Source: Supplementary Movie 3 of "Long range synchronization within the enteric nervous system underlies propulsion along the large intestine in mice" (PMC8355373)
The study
The authors remove the whole colon from C57BL/6J mice, keep it in a warmed, oxygenated bath, and film its wall while recording electrical activity from the smooth muscle, to infer how enteric neurons act when the gut is distended.

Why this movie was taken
It records two widely separated sites while the colon is filled with fluid (Krebs solution) from its proximal end. Top left: the colon, oral end left, anal end right. Two suction electrodes, 30 mm apart, touch the outer surface: Electrode 1 (orange, proximal colon) and Electrode 2 (blue, distal colon). Bottom left: their voltage traces in matching colours; slower waves are junction potentials (muscle responses to nerve input), fast tall spikes are action potentials. Right: spatio-temporal map of gut diameter, oral left, anal right, time running down; white is narrow, black is wide. The green line, added by the authors, marks a position along the colon in video and map. Time bars 10 s; no clock is printed.

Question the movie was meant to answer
During fluid filling, how does muscle electrical activity at the two sites compare, and how does it relate to wall movement?

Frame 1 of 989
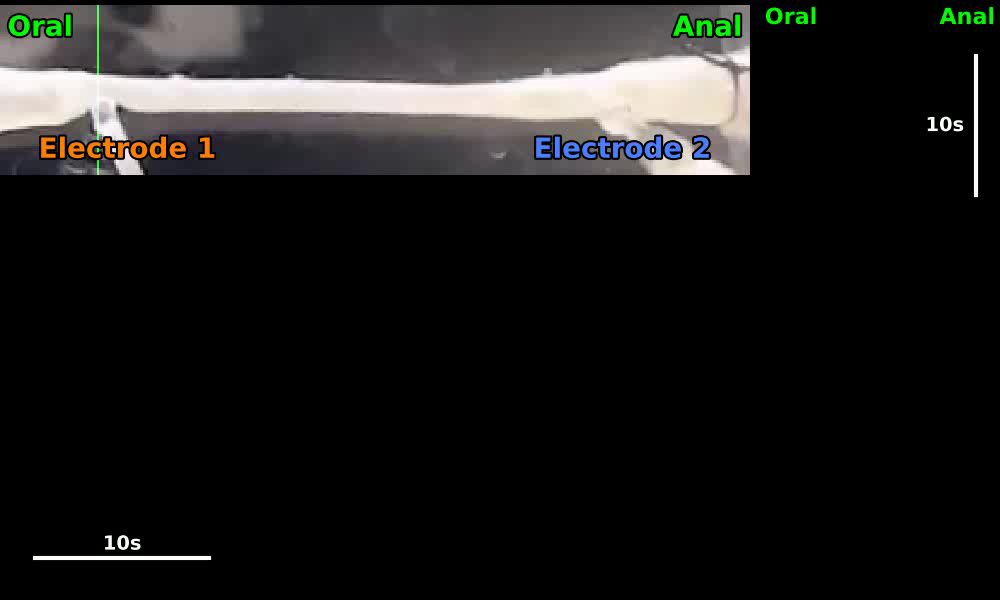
The isolated mouse colon is a muscular tube that carries its own nervous system. Beneath its outer surface lie longitudinal and circular smooth muscle, with the myenteric plexus between them. From other work, stretch or mucosal stimulation activates enteric sensory neurons and interneurons. These drive excitatory motor neurons, which release acetylcholine and tachykinins, and inhibitory ones, which release purines and nitric oxide. Muscle responds with excitatory or inhibitory junction potentials; when depolarised enough, it fires calcium-based action potentials that trigger contraction. Interstitial cells of Cajal and electrical coupling help spread these signals through the muscle.

Fluid filling from the proximal end will stretch the wall, and the two electrodes, 30 mm apart, will test whether proximal and distal muscle receive nerve input at the same time, and whether that input turns into spikes and wall movement at each site.

At this moment the mid-colon is a slim, fairly even tube, wider toward both the oral and anal ends, with no sharp contraction ring, so it probably holds little fluid. One still cannot separate muscle tone from an empty lumen. Neither the voltage traces nor the diameter map has begun, so whether the muscle is electrically quiet is still unknown.

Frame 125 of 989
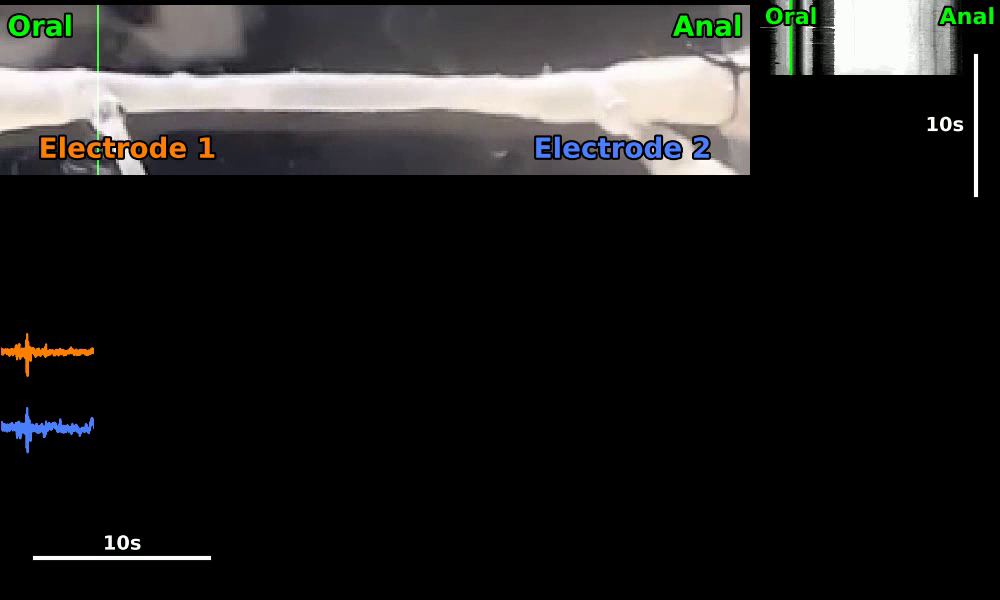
The colon wall is still electrically quiet at the start of filling, and fluid has probably only just begun to enter the narrow mid-colon. For most of these roughly 5 s, the diameter map keeps steady bands, with no travelling contraction. By the end, the mid-colon is slightly wider and looks a little more translucent, as expected if Krebs solution is stretching it passively, although muscle relaxation could contribute.

Both electrodes record one brief, biphasic deflection at about 1.5 s, nearly identical in shape and with no visible delay across 30 mm. With no contraction following at either site, it is more likely a shared artefact, perhaps from handling or starting the infusion, than muscle action potentials. Afterwards, proximal muscle is almost flat, while the distal trace shows small fluctuations and a slight final upswing, which may be the start of a junction potential but is too short to identify. Stretch has not yet evoked a clear coordinated motor response.

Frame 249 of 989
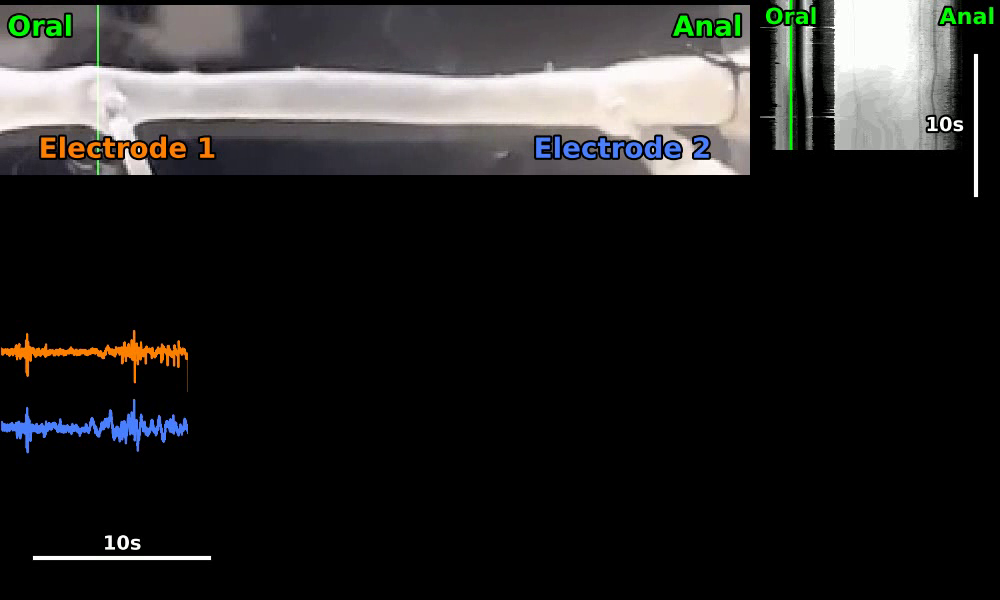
The filling colon is stretching, and its muscle is leaving electrical quiet at both ends. The mid-colon widens along its whole length by more than half, from roughly 1.8 to 2.9 mm, mostly between 5 and 9 s, turning from white to grey in the diameter map with no contraction ring or travelling narrowing. Incoming fluid probably drives this, possibly helped by inhibitory relaxation.

From about 5 s, distal muscle shows slow, repeated deflections. This supports reading its earlier upswing as a junction potential, so stretch is probably recruiting enteric circuits. Proximal activity emerges slightly later, with smaller, sharper deflections. By 8–10 s, both sites fluctuate at perhaps two per second, resembling the roughly 2 Hz neural rhythm known from mouse colonic motor complexes [PMC7418536], but matching is still loose.

A second sharp deflection, at about 7.5 s, again hits both electrodes together. A jolt of the oral wall, far too brief to be a muscle contraction, follows each of these two deflections by about half a second, so a shared mechanical disturbance remains plausible although the timing is not exact. The proximal trace ends in a large downstroke, possibly an action potential beginning; no contraction accompanies it yet.

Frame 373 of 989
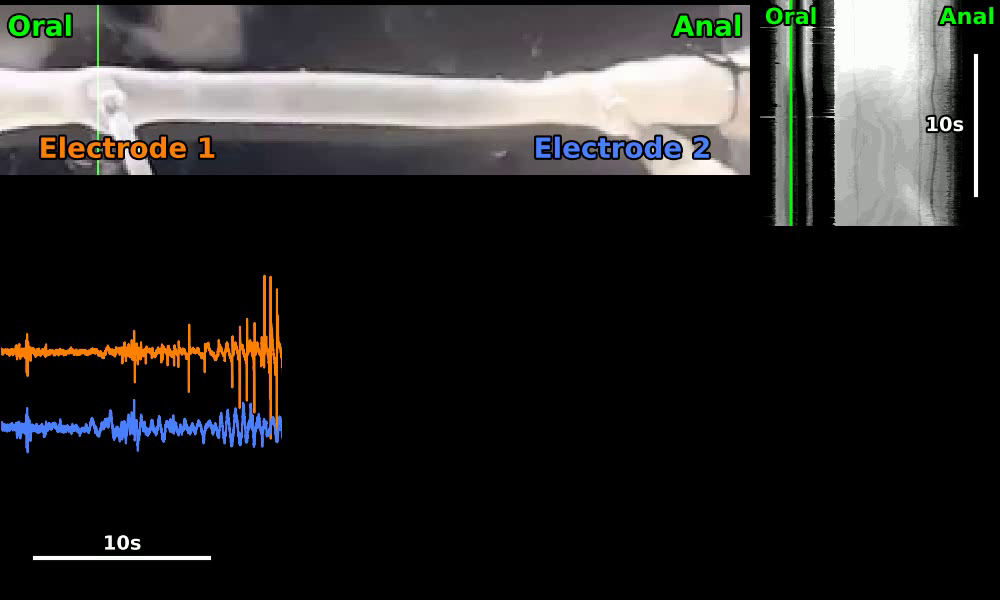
The colon's enteric circuits now appear to be driving muscle at both sites in a shared rhythm, but with different outputs. From about 12 s, distal muscle produces regular junction potentials a little faster than two per second. From about 13 s, proximal muscle fires large action potentials at nearly the same spacing, up to the end at about 16 s. Such matching over 30 mm makes a common neural drive likely. The proximal downstroke noted earlier completed as one biphasic spike, supporting an action potential.

Distal muscle shows no comparable spikes, so its input probably stays below threshold; descending inhibition could contribute, but these traces cannot separate excitatory from inhibitory potentials.

From about 13 s, a shallow narrowing forms just oral to the distal electrode and creeps anally by a few millimetres, probably a weak contraction. The proximal wall shows no clear ring despite its spikes, perhaps because force has yet to build, or because the electrode obscures it.

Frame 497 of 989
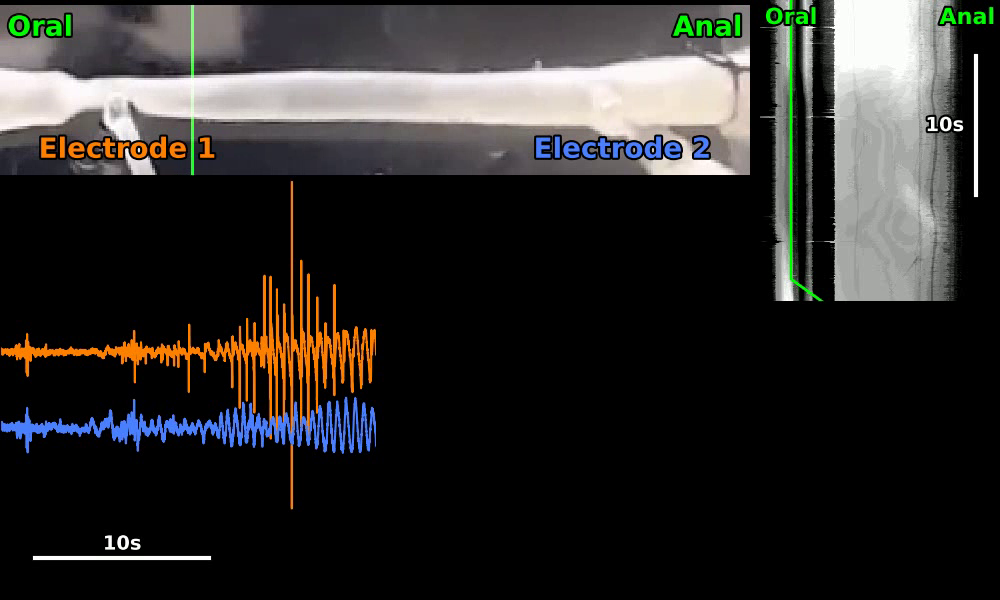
The proximal colon is turning its spike burst into a contraction. From about 16 s, some 3 s into the burst, the wall just oral to Electrode 1 begins to narrow, and by 18 s it is a clear ring, seen as a brightening band in the diameter map. This supports the earlier idea that force needed time to build. Repeated calcium entry probably sums into sustained circular-muscle shortening.

Large spikes end at about 19 s, but proximal muscle is not simply silenced: junction potentials continue at about 2 Hz, and small fast spikes still ride on the rise of several of them. Distal potentials grow and keep step with them to within about 0.1 s. Shared enteric input therefore persists while proximal spiking weakens, although wall movement could have altered electrode contact. The distal muscle still does not spike; its shallow narrowing has faded and that wall has widened again, consistent with fluid displacement or descending inhibition.

From about 19.5 s the authors' line advances anally. Narrowing has also begun to spread past Electrode 1: the wall about 3 mm beyond it has lost roughly a third of its width by 21 s, while the wall under the line has barely changed. The contraction is thus starting to propagate, behind the line. The tallest spike, near 16.4 s, keeps its place in the rhythm and comes about half a second before a brief jolt of the wall, so it is probably a real action potential of uncertain size.

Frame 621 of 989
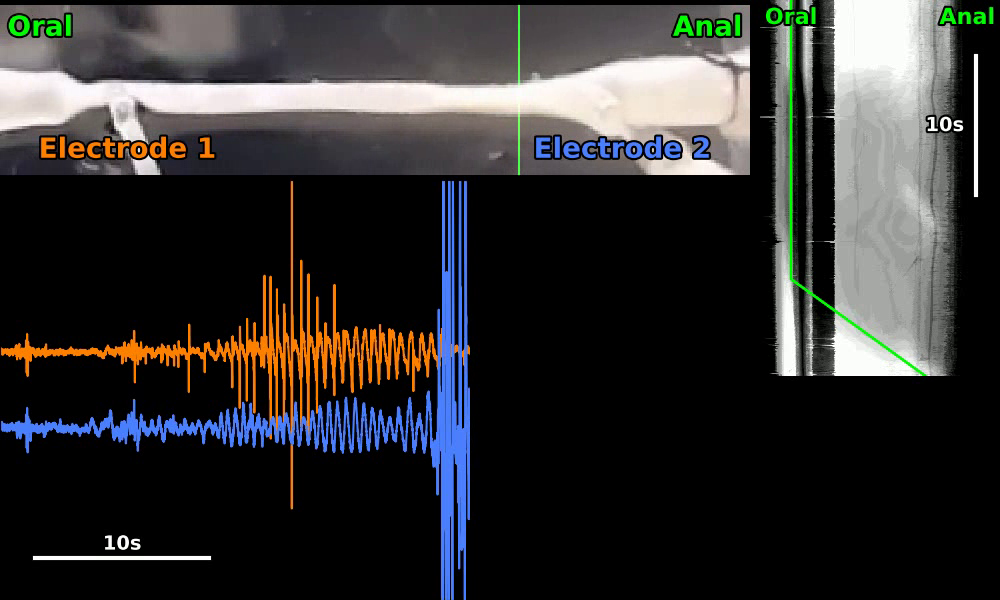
The colon is now sweeping a contraction anally. Beyond Electrode 1, the wall narrows progressively behind the authors' line, and a bright diagonal front in the diameter map follows it, so the narrowing that had crept past the electrode was the start of propagation. The line covers about 20 mm in roughly 5 s, near 4 mm/s. The wave is probably pushing fluid anally, though the wide terminal segment does not measurably widen as it approaches.

Ahead of it, the shared junction potentials slow only a little, from about 2.1 to 1.8 per second at both sites, and stay in step, with the proximal ones trailing by 0.1–0.2 s. At about 24.6 s, distal muscle crosses threshold and fires off-scale action potentials in a dense cluster lasting little more than a second, while the front is still roughly 8–12 mm oral to Electrode 2. The order suggests enteric drive, perhaps with rising stretch, excites this muscle before the main contraction arrives, although movement may inflate the amplitude.

Proximal junction potentials shrink to near baseline within about a second of this, yet that wall stays narrow. Residual tone or an emptied lumen could explain this, and altered electrode contact could contribute to the quiet trace.

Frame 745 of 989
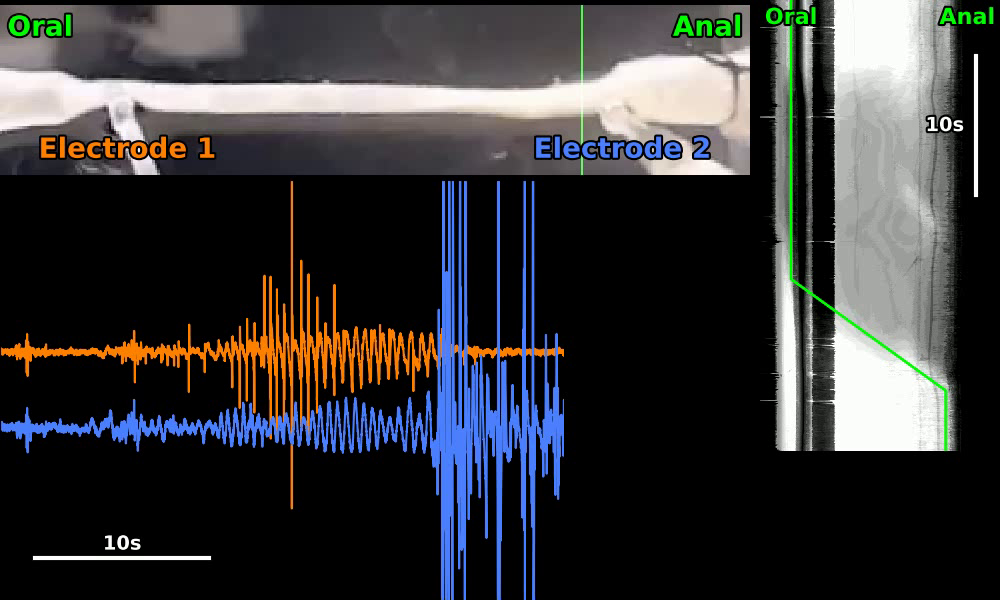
The contraction has reached the distal site and stalled there. Its front slows to a stop at about 27.5 s, just oral to Electrode 2, after covering roughly 30 mm at near 4 mm/s; the wall immediately behind it tightens a little further until about 29 s. The colon behind it stays narrow, with a sharper shoulder where the last segment remains wide. That segment had the same width before filling and did not change as the front arrived, so it may be held open or filled with contents that do not yield; descending inhibition could also keep it relaxed, and these views cannot separate the two.

Distal muscle fired most densely before the front arrived. It now produces isolated off-scale spikes at about 28.1, 29.5 and 30.1 s, with smaller, irregular spikes and deflections between and after them. These late spikes have no proximal counterpart, so a shared artefact is unlikely, but local wall movement may still distort them.

Proximal muscle stays almost silent for over 5 s, so the earlier shared rhythm has broken down. The common drive may have ended proximally, or electrode contact may be poorer there. The wall remains narrow without spikes, which fits an emptied lumen or residual tone.

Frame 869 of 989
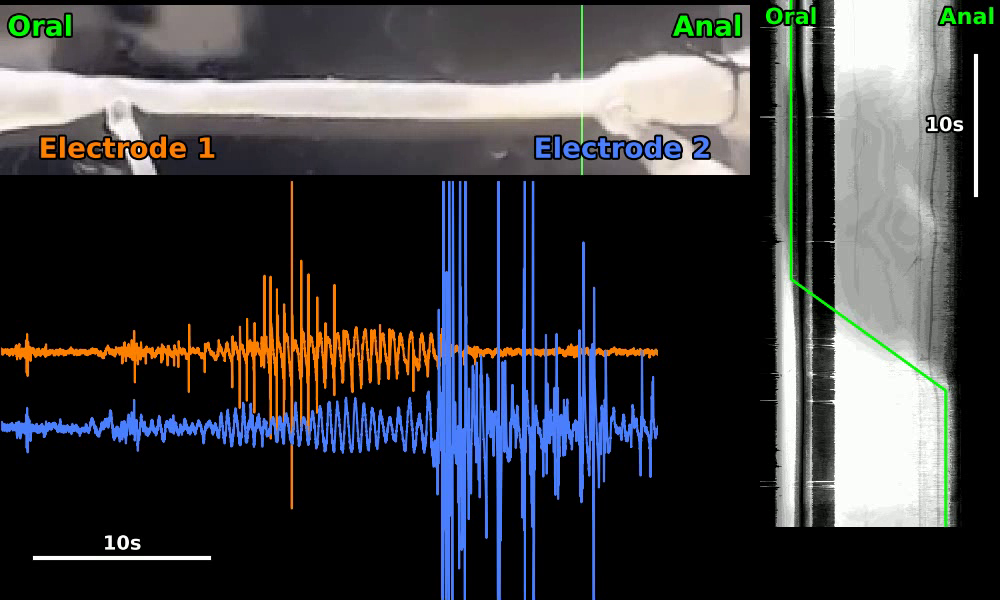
The mid-colon is beginning to relax and refill, while distal muscle fires its last weakening spikes. For about 4 s the colon stays narrow behind the stalled front. From about 35.5 s, grey returns to the white mid-colon in the diameter map, and by the end the tube is about a quarter wider along its length. Tone is probably fading as Krebs solution enters; the terminal segment keeps its width, so there is no sign that fluid is flowing back from it. The proximal wall at Electrode 1 has also begun to loosen slowly.

Distal action potentials come in pairs, near 32.9 and 33.5 s, then 36.1 and 36.7 s, with the second pair smaller and irregular low activity between. The roughly 0.6 s spacing within each pair is close to the earlier 2 Hz rhythm, so residual enteric drive is plausible. Brief jolts of the oral wall at about 33.9 and 34.2 s come after the first pair and leave no deflection on the proximal trace, so movement is a weak explanation for these spikes.

Proximal muscle remains almost flat, so the two sites are still uncoupled. Widening has resumed without shared junction potentials, much as when filling began, but renewed stretch has not yet recruited the circuit.

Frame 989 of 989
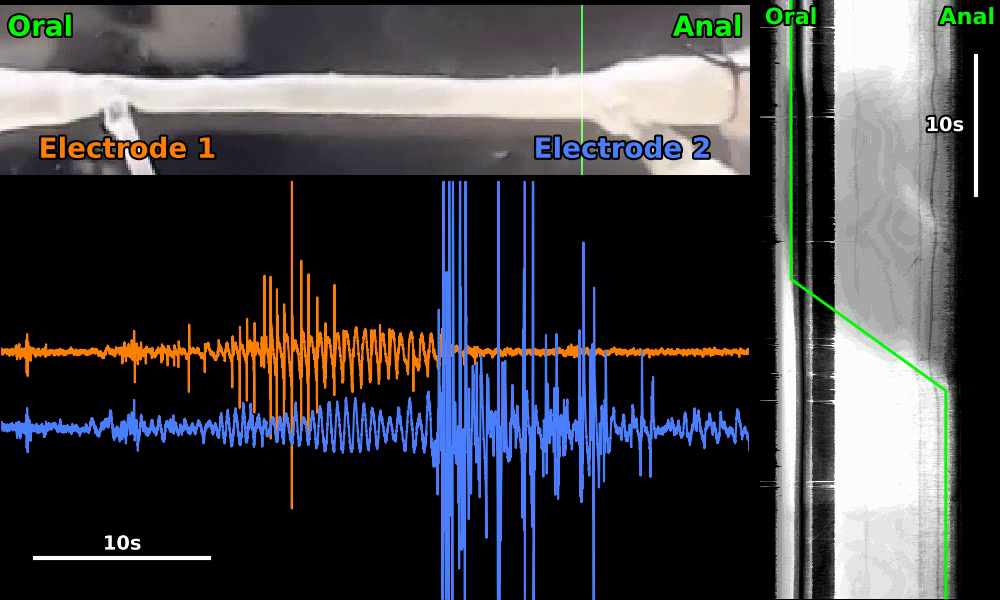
The colon has settled into a partly relaxed state, with weak enteric output probably persisting only at the distal site. After its last spike pair, distal muscle is nearly quiet until about 38 s, then produces irregular deflections, roughly one to two per second, until the end at about 42 s. They resemble the earlier junction potentials in size but not in regularity, and none reaches spike threshold. Residual or restarting neural input is plausible; slow wall movement could also contribute.

Proximal muscle stays flat, so the shared rhythm has not returned. The mid-colon has regained a little under half of the width it lost, and the map stays much paler than before the contraction, so refilling is shallow. Stretch may be too weak to recruit the whole circuit, or the circuit may be in a quiet phase after its burst.

Across this movie, the two sites share a roughly 2 Hz rhythm while the colon is distended and contraction begins. Large spikes appear first proximally, then distally, each starting before the main narrowing of the wall near that electrode; the distal site also narrowed weakly earlier, without spikes. Coordination disappears once the mid-colon has narrowed. A common neural drive with locally set muscle output fits this sequence.

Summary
The isolated colon's enteric neurons probably convert fluid stretch into patterned muscle input, and each region's muscle decides whether to spike. The wall was electrically quiet until about 5 s, when the mid-colon began to widen, by more than half within about 5 s. By 8–10 s both sites fluctuated, and from about 13 s they shared a rhythm near 2 Hz: proximal muscle fired large action potentials until about 19 s, then only small ones, while distal muscle showed only junction potentials. A proximal ring began to form at about 16 s and was clear by 18 s. The contraction swept anally from 19.5 to 27.5 s, covering roughly 30 mm at near 4 mm/s and narrowing the mid-colon behind it. Before it arrived, the shared rhythm slowed slightly, to about 1.8 Hz. At about 24.6 s distal muscle began spiking and proximal activity faded. The front stalled just oral to Electrode 2; the terminal segment stayed wide, its width unchanged throughout. Distal spikes weakened until about 36.7 s as the mid-colon widened slightly from 35.5 s. Proximal muscle stayed quiet to the end.

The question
The movie answers this largely for timing, less for cause. Both sites carry junction potentials in step to within about 0.1–0.2 s across 30 mm, before and during early propagation (frames 373–621), so timing is shared while spiking is local. The contraction itself takes about 8 s to cover the same distance. Proximal spikes precede the proximal ring by about 3 s (frames 373–497). Distal spikes begin about 3 s before the front stops near Electrode 2 (frames 621–745). Electrical rhythm is therefore not a simple copy of wall movement: it spans tissue the contraction has not reached, a weak distal narrowing occurs without distal spikes, and narrowing persists without proximal activity. Another recording from the same study (Supplementary Movie 7) agrees: the two sites keep a shared rhythm, with proximal spikes, while the wall barely moves. Proximal spikes ride on the rising phase of each potential, which suggests excitatory input there, and the study's movie descriptions call the potentials excitatory. Unresolved are any added inhibitory input and the neural origin, because no nerve blocker is used here. This is one contraction, with possible movement artefacts.

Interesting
1. Proximal junction potentials fade within about a second of distal spiking starting (24.6 s). Drive may pass from the proximal to the distal circuit, or emptying may remove proximal stretch. Electrode contact could also have changed, but Supplementary Movie 5 shows the same hand-over in a colon whose middle is already narrow, which makes poor contact or mid-colon emptying less likely as the whole explanation. Test with more electrodes, or by holding proximal distension constant.

2. The shared rhythm slows together at both sites, from about 2.3 Hz at 13–16 s to about 1.8 Hz just before distal spiking, and by the end the proximal potentials trail the distal ones by 0.1–0.2 s. One neural network may be changing pace as load shifts. I am fairly sure of this modest slowing, less of its cause. Test with paired recordings and myenteric calcium imaging at controlled pressures, with and without tetrodotoxin.

3. Distal muscle fires its largest spikes while the segment just anal to the front neither narrows nor widens. That segment may be held open or filled with unyielding contents, making contraction nearly isometric; inhibition may limit force; or spiking may be confined to muscle near the electrode. I have low confidence between these. Test by recording pressure and outflow at the anal end, and by blocking nitric oxide synthase and P2Y1 receptors.

